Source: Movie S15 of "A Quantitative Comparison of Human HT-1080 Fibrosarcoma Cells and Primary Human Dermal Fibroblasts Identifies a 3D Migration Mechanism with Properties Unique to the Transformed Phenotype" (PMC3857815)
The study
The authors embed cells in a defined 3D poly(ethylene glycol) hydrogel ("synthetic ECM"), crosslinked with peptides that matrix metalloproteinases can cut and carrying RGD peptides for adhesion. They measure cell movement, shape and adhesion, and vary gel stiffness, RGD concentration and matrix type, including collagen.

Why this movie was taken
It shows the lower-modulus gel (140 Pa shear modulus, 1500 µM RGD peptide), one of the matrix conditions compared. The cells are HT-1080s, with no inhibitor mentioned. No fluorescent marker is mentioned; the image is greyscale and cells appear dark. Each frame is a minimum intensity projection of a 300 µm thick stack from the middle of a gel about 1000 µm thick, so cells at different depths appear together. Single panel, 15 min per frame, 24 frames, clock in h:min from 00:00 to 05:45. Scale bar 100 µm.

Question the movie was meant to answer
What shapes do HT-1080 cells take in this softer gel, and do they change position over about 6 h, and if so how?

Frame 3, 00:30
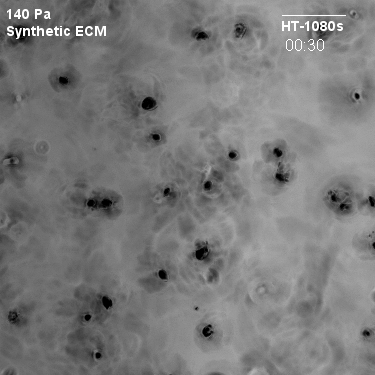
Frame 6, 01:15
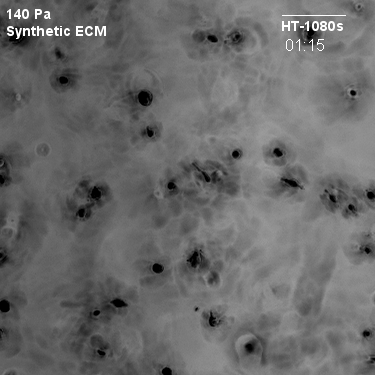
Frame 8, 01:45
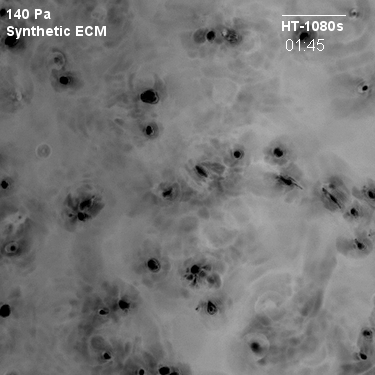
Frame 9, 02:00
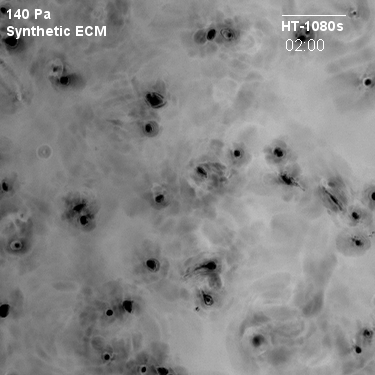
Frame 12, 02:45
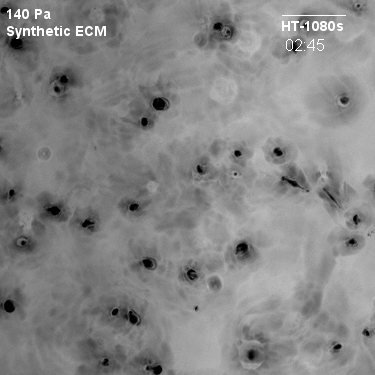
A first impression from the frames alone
A small cell trails a larger one for over 4 h and repeats its turns after a delay. Seen: the larger cell goes rightward, turns downward around 02:30-03:45, then drifts right again. The smaller cell stays roughly 25-50 µm behind. It also goes right, hesitates at 03:15-03:30, turns down by about 04:15, then goes right, with a lag of roughly an hour. Its path is offset by about 10-20 µm in projection, so exact track reuse is not shown. My notes treated these cells as independent. Known: invasive cells, including HT-1080, can open proteolytic tracks in collagen that other cells use. Inference: the leader may leave cut or softened gel, or pull strain that guides the follower, even in this synthetic matrix. Coincidence and different depths remain possible.

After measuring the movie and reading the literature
Small cell near larger one, not on track
In one pair of tumour cells, the smaller turns down about an hour after the larger one, but it crosses the larger cell's path instead of following it, and with a single pair and mixed statistics chance is the likeliest explanation while a weaker influence cannot be excluded.

What could not be tested comes first: depth, gel strain and gel cutting are invisible in this projected movie, and only one pair shows the behaviour. No mechanism is tested here.

Seen. HT-1080 fibrosarcoma cells in this soft, protease-cleavable gel wander mostly as separate, persistent cells. At lower left a small cell stays near a larger one, 22-46 µm away in frames 3-23. The larger heads right, turns down from 02:00 to 03:45, then right. The smaller heads right, turns down from 03:15 to 04:30, then right. A static speck barely moves, so this is not drift. Headings agree best when the smaller cell is delayed by 2-4 frames (0.81, against 0.30-0.45 at most reverse lags), though the peak is broad.

Track reuse is contradicted. The smaller cell is within 10 µm of the larger cell's earlier path in 5 of 21 frames, where a planted follower is in 21 of 21. It crosses that path at about 74° and ends ahead, while the larger cell turns back.

Whether the larger cell influences the smaller at all is less clear. In the first test 2.6% of other pairs matched as well, and 12-16% after removing mean motion. Close pairs were not significantly better matched than distant ones (34 against 775, p=0.11), although only this movie and the S1 control supplied close pairs. A stricter test went partly against chance: only 3 of 270 other pairs matched over all frames (5 of 270 over frames 3-21), and simulated walkers reached the score in 3-16% of cases after correction for the number of close pairs, or 1.3-2.6% if asymmetry is also demanded, a criterion added afterwards. The smaller cell is also somewhat nearer the path than other tracks placed there (p=0.046; p=0.15 against its own rotations).

Inference. Persistence near 100-110 minutes, measured at 220 Pa, gives each cell only a few turns, and the pair was chosen by eye because it looked alike. Chance remains the best explanation, about 65%. Diffuse guidance without track reuse is about 20%, track reuse about 3%. With the MMP inhibitor almost nothing moves, so that panel cannot test following.

The paper excludes interacting cells and reports no following; Figures 3, 6, 8, 9, S1 and S9 show none. The nearest opened work shows HT-1080 cells following artificial collagen tracks. What would be new is only the untested possibility of guidance off the track; z-stacks and many close pairs are needed.

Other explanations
1. Diffuse guidance by softened or strained gel, or a secreted cue (about 20%). For: the borderline heading and asymmetry results; parallel downward runs at 13-15 µm offset (frames 16-18). Against: no general close-pair effect; mean-removed score unremarkable. Mechanism untested: no gel strain, cleavage or depth signal in this movie.
2. Reuse of a cut track (about 3%). For: HT-1080 cells barely move with the MMP inhibitor. Against: 5 of 21 frames near the path, planted 21 of 21; steep crossing; number of near frames no better than chance (p=0.35).
3. Sister cells or contact pair (about 7%). For: dividing cells with moving daughters occur in this system (Fig. S9F). Against: 62 µm apart at frame 1, approaching from different directions, no division seen. Earlier division is untestable.
4. Drift, repeated frames or wrong linking (about 2%); rest unassigned. Speck static, identities clear by eye in frames 3-24.

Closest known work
PMC9110550 (opened by search terms) is nearest: HT-1080 cells follow laser-cut microtracks in collagen, singly or merging into groups, with MMPs inhibited. Same: cell line, guidance by existing space. Differs: artificial tracks, collagen, confinement.
PMC5575316 (opened by search terms): in MMP-cleavable synthetic gels, degradability sets single-cell or strand-like endothelial invasion. Differs: endothelial sprouts, no delayed following by separate cells.
PMC10980809 (not opened; abstract opening): microinterfaces built into hydrogels guide migration.
PMC3857815 (source, opened): no pair analysis.
Left as new: only an untested possibility, delayed heading similarity without track reuse between separate HT-1080 cells in PEG gel. None of 8 title and abstract searches returned it.

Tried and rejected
Moving-window speck tracking failed, replaced by a fixed window. Shadow direction and edge sharpness as depth proxies were uninformative because neighbours contaminate the ring, so relative depth is unknown. Hand correction of merged blobs (for example frame 4). Lags 7-8 with 3-frame steps score 0.83, and single-frame steps peak at lags 2 (0.68) and 7 (0.70), so the lag is poorly defined. The first-draft null let short overlaps with as few as 7 steps count, which made chance look easier; a check repeats it with at least 10 steps and weakens the chance reading. Some of the matching pairs in a check include the larger cell itself; leaving both cells out still leaves 3 of 210. The automatic tracking in a check gives this pair 0.73 forward and 0.24 reverse, the highest of the movie's 10 close ordered pairs. Needed but not possible here: depth from z-stacks, gel strain or cleavage imaging, many close pairs, an inhibitor test in moving cells.

